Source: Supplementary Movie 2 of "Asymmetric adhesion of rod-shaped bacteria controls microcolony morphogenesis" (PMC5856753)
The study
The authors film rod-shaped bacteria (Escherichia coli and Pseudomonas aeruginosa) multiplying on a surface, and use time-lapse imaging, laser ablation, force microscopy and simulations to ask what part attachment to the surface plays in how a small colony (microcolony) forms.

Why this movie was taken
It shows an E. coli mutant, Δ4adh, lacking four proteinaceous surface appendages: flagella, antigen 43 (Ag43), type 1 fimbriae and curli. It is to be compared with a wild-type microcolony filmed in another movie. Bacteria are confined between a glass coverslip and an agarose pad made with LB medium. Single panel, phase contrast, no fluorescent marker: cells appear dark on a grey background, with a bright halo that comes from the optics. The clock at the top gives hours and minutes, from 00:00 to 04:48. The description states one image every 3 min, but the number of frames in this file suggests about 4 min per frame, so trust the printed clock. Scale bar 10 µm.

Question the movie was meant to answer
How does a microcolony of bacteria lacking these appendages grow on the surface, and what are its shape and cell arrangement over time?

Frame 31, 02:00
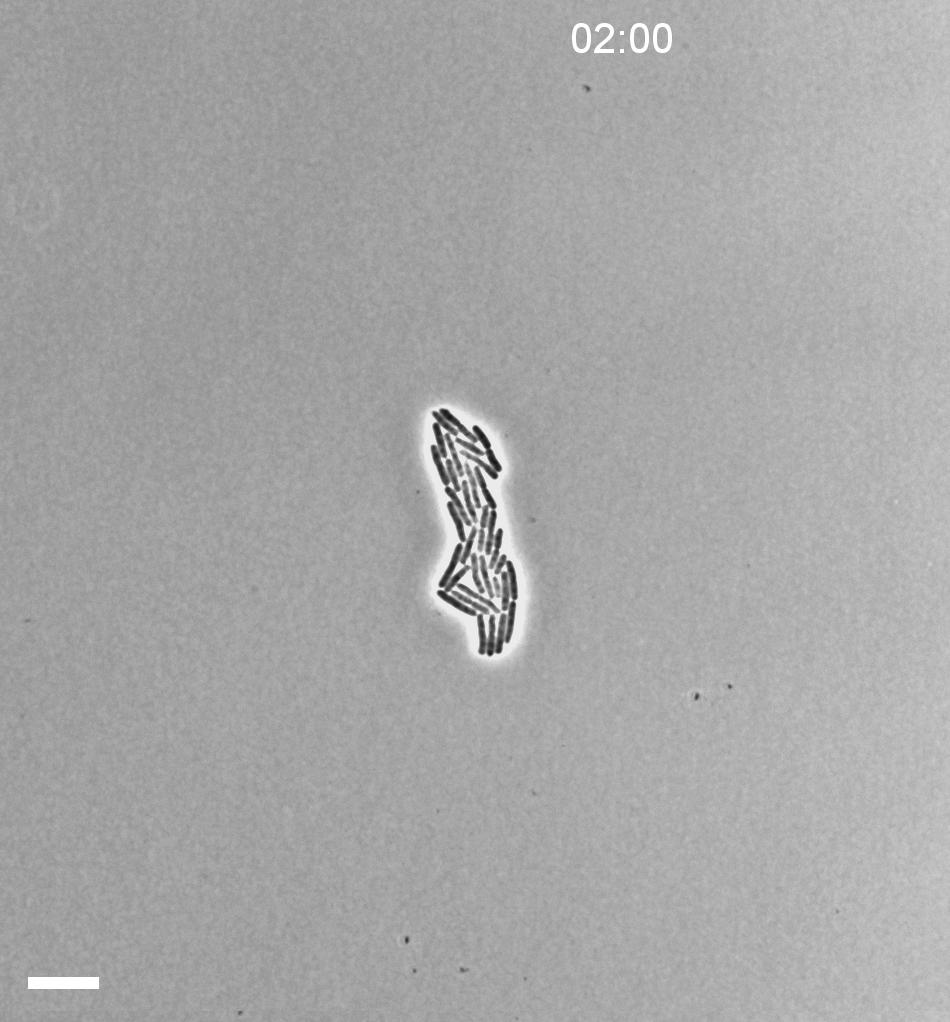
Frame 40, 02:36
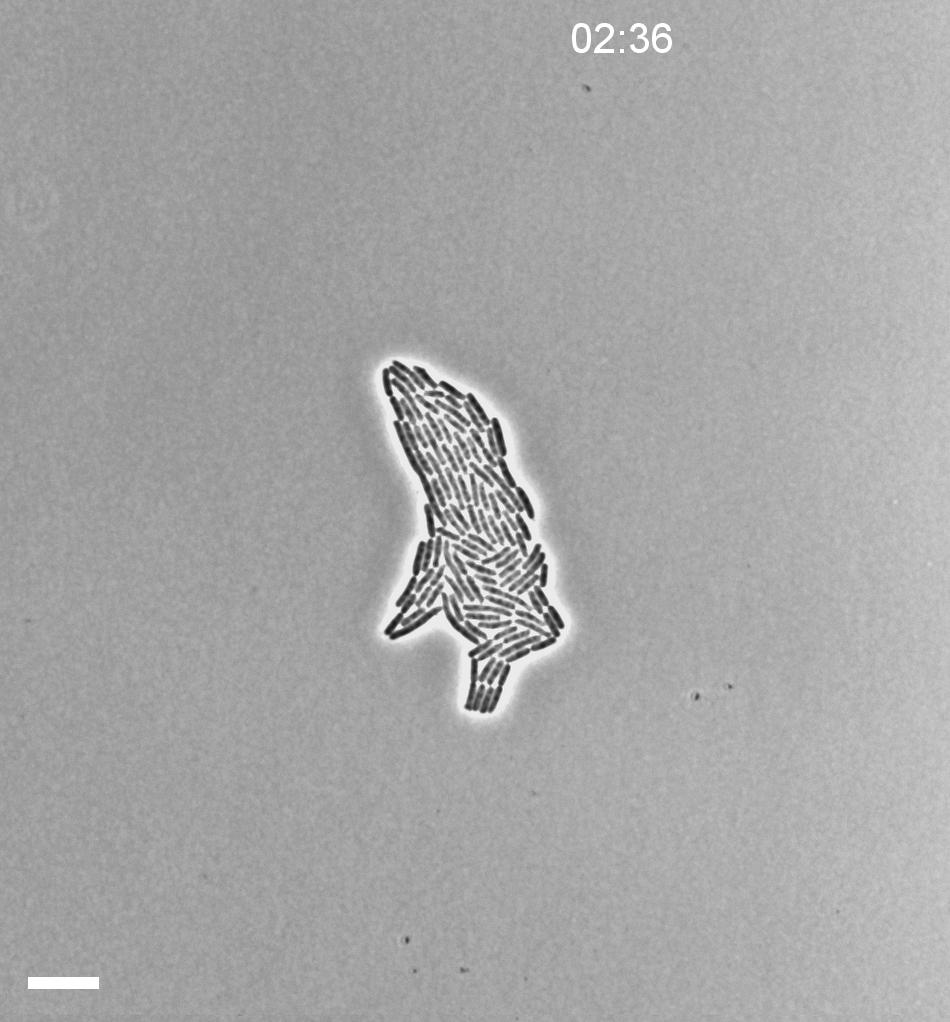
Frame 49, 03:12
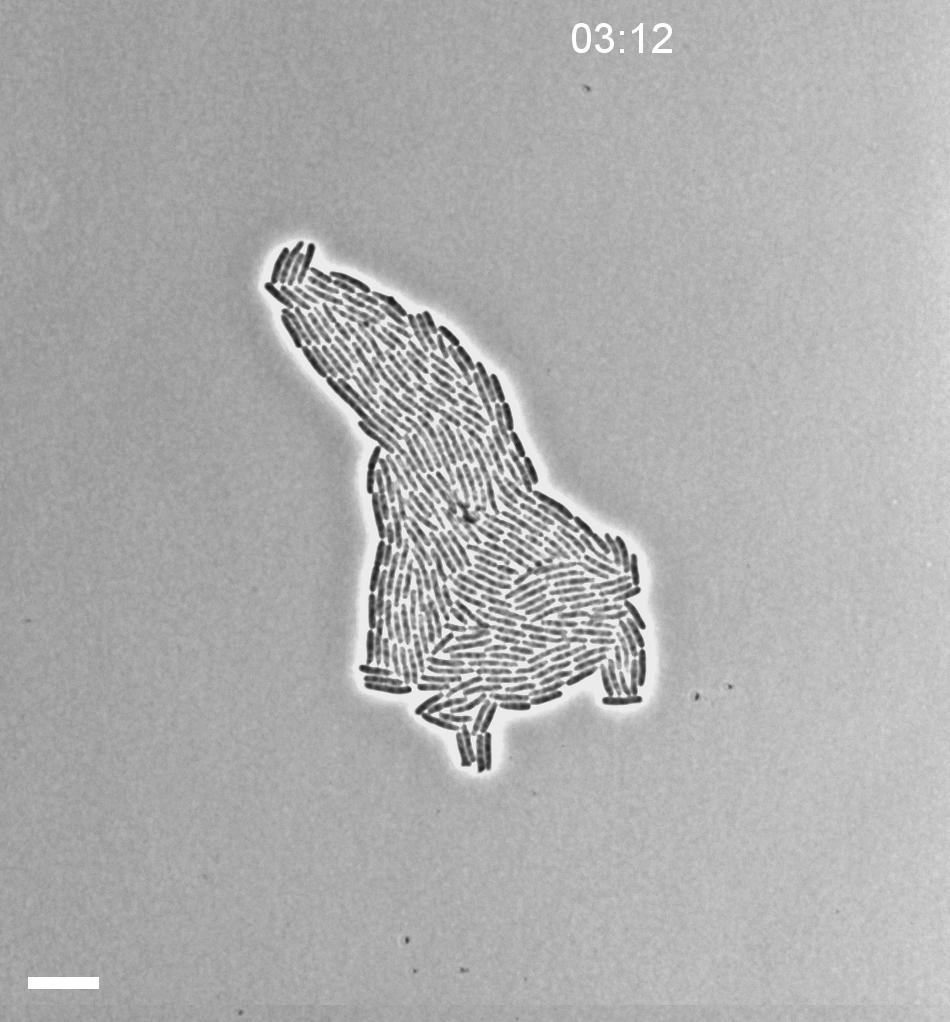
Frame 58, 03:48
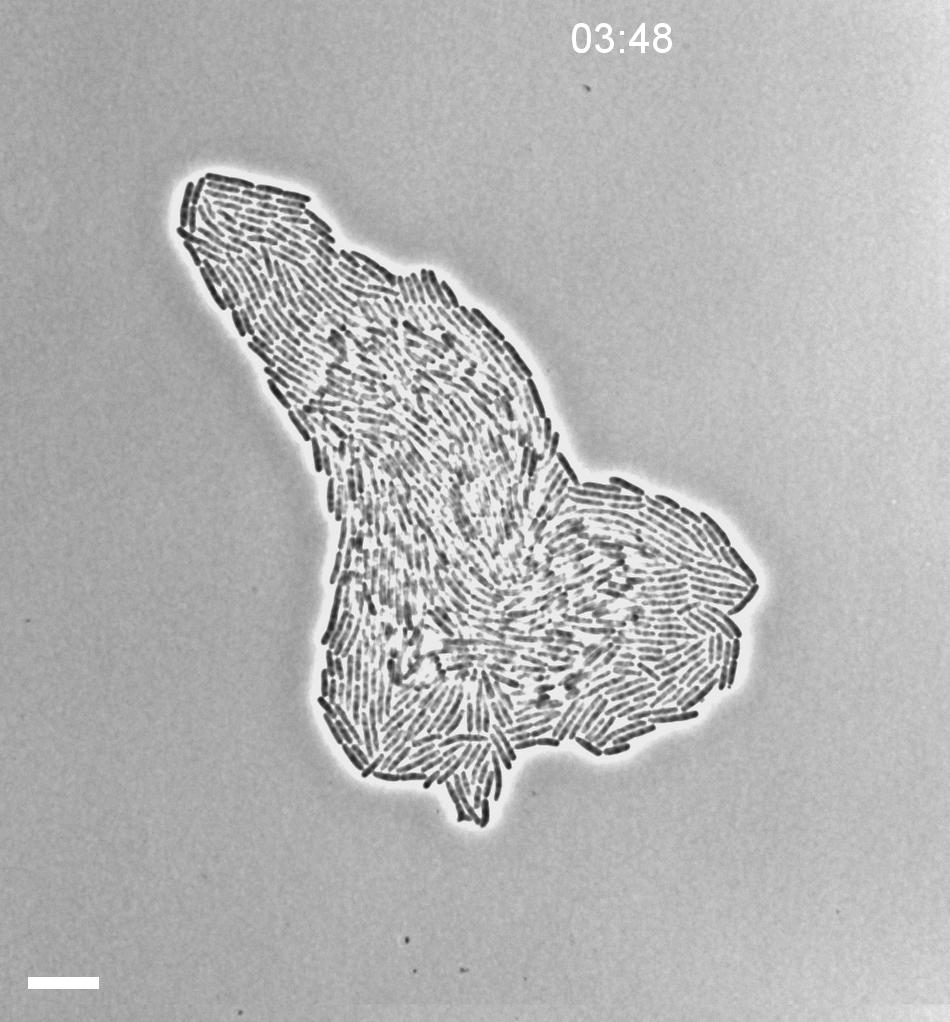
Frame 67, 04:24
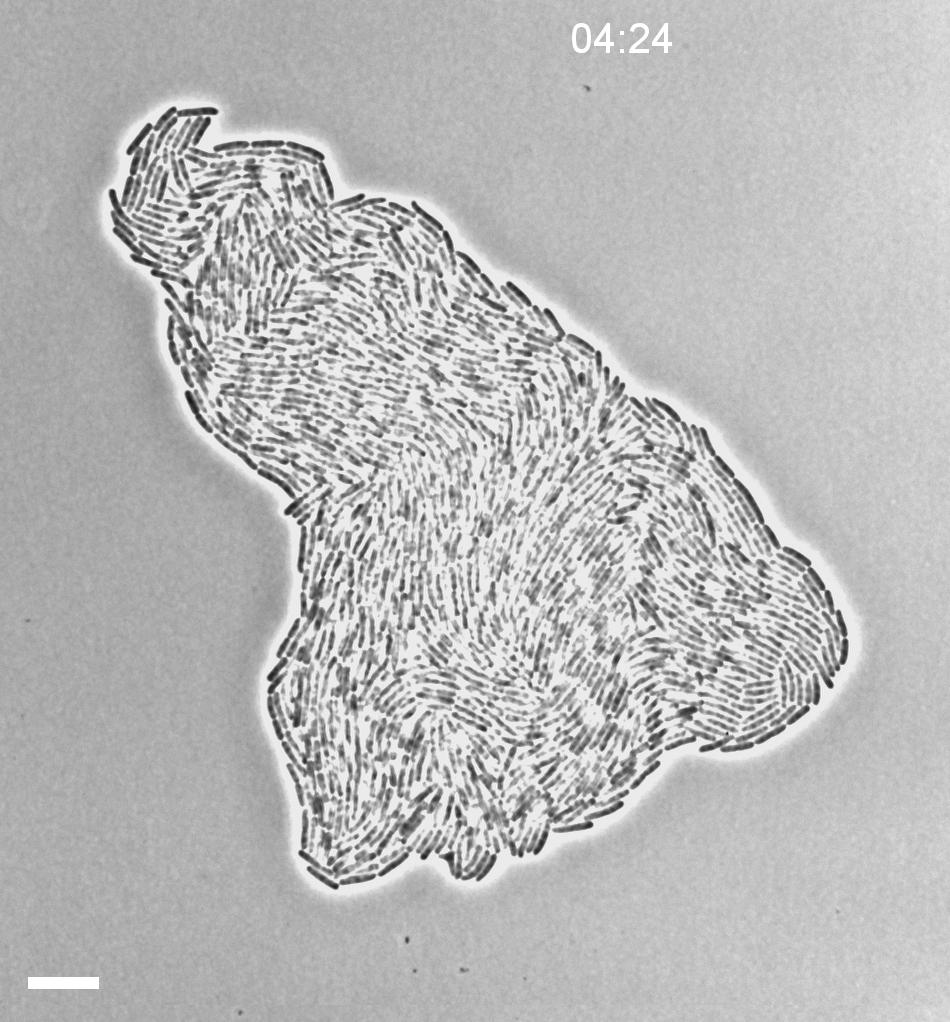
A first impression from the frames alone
The first dark spot may fade and then lift again at the same material site, giving the second layer two origins. Seen: a spot appears by 02:52, is strong at 03:00 and faint by 03:08 to 03:12. At 03:16 short dark rods appear close to where the slow drift of that first spot would place it, apart from the central cluster, and by 03:32 overlapping rods span both sites. The notes treat the fading as a rod lying down and the layer as starting centrally. Inference: the same few cells could sit near the lifting threshold, tilt, relax after a neighbour rearranges or divides, and tilt again as compression rises. A defective or damaged cell that recurrently looks dark, or an unrelated second cell, could mimic this.

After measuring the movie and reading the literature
An early overlap fades, then neighbours lift nearby
In one flat bacterial colony a first overlap between two cells lasted about 20 minutes and flattened again, and 4 to 8 minutes later cells next to it along the same seam rode up, while a separate cluster was already rising at the colony centre.

The limit comes first: this is one event in one colony, the fade was not repeated in the wild-type movie, and the identity of the cell that rises the second time cannot be proved from frames 4 min apart.

A colony squeezed between glass and gel spreads as a single sheet before cells climb onto others. The paper treats this as an event at the centre, counted by colony size. The question was whether the first dark spot fades and then lifts again at the same place.

The spot is real. Until 02:44 the place is ordinary. From 02:48 the pole of an oblique cell rides over a cell lying across its path, and from 02:52 to 03:00 it is the darkest interior point (z about -4.4). It weakens, and at 03:12 its own moving position is back to normal (z 0.0 to 0.7). Drift is nil and the central focus is strongly dark in the same frame, which rules out defocus.

At 03:16 two dark tips stand on the same seam (z -4.6 and -3.7), about 1.1 and 2.7 µm upstream of where the first spot should be. At the original's predicted position darkness is mostly normal, so my reading is that neighbours, not the same cell, rise. With the smallest plausible shifts the nearer tip is only 4 px off, so the same cell remains possible.

The other focus begins at 03:04 near the centroid (0.10 of the equivalent radius, against 0.39 for the first spot). The two groups are separate at 03:16 and 03:20 and lie within one rough layer by 03:32. Two foci are therefore seen; the first reader's 'two origins' holds, 'the same few cells' does not.

In the wild-type movie an overlap also appears at a seam 16 min before general lifting, followed by three foci at once. It stays dark throughout. Early overlaps and several foci thus occur in 2 of 2 movies with a second layer, and the fade in 1 of 2.

Known work places escape near the centre, at about 0.2, and links buckling, seen as dark spots, to defects in cell orientation. The main figures and the passages read in the source paper do not mention a transient or second site. What remains new is small: one overlap that relaxed before its neighbours lifted. Mechanism, compression and tilt are untested; faster imaging or confocal depth would decide which cell rises.

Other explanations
(1) Same cell or its daughter tilts, relaxes and tilts again: with the smallest shifts the nearer dot is only 4 px (0.6 µm) off; but A's predicted place is at normal darkness at 03:12; about 20%. (2) The overlap never ended and slipped along the seam or dipped between frames: the 03:12 dot 12 px upstream has z -2.1 and could be the old overlap handed on; about 5-10% as a separate reading. (3) Debris, lysing or defective cell: against, it arises from ordinary monolayer, moves with cells for six frames and changes shape; under 5%. (4) Focus, display or encoding artefact: against, B is dark (z -5.7) while A is at baseline, zero drift; under 3%. (5) Unrelated cells lifting there by chance: against, same seam and almost no other dark interior minima before the wave; under 5%.

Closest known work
Nearest: PMC4208374 (opened): same glass-agarose E. coli geometry; confocal position of the first escaping cell, 'always near the centre', d_inv about 0.2; in simulation the transition is very rapid. B (0.10) agrees; A (0.39) is farther out and transient. PMC6180060 (opened): E. coli monolayers, buckling seen as dark spots, excess of -1/2 defects near the buckling point, defects may relax stress; analysis stops at buckling. PMC3498271 (opened): one central grey dot enlarges into a two-layer core. PMC6411370 (opened): concentric second layer on agar. PMC11754464 (search abstract only): layer formation at defects in Myxococcus xanthus. Left as new: one observed off-centre overlap that returns to baseline before adjacent cells lift at the same seam.

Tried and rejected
Optical flow alone for cell identity: one cell spacing is about 8-9 px, close to the displacement per frame, so slips of one cell are possible; masked correlation narrowed but did not remove this. Thresholded dark area: shows no fade, because ordinary cells add to it. My first idea that a third tip at (560,558) was A returning: z 0.0, not supported. Grouping of dark minima after 03:20: uninformative. WT measurement failed in a check (bad mask) and worked; the main-movie control in a check failed for its mask (over 2,000 minima, background included), so main and WT z values come from different masks. Not run: rod length, tilt angle, confocal depth, lineage by segmentation; overlapping rods could not be segmented.

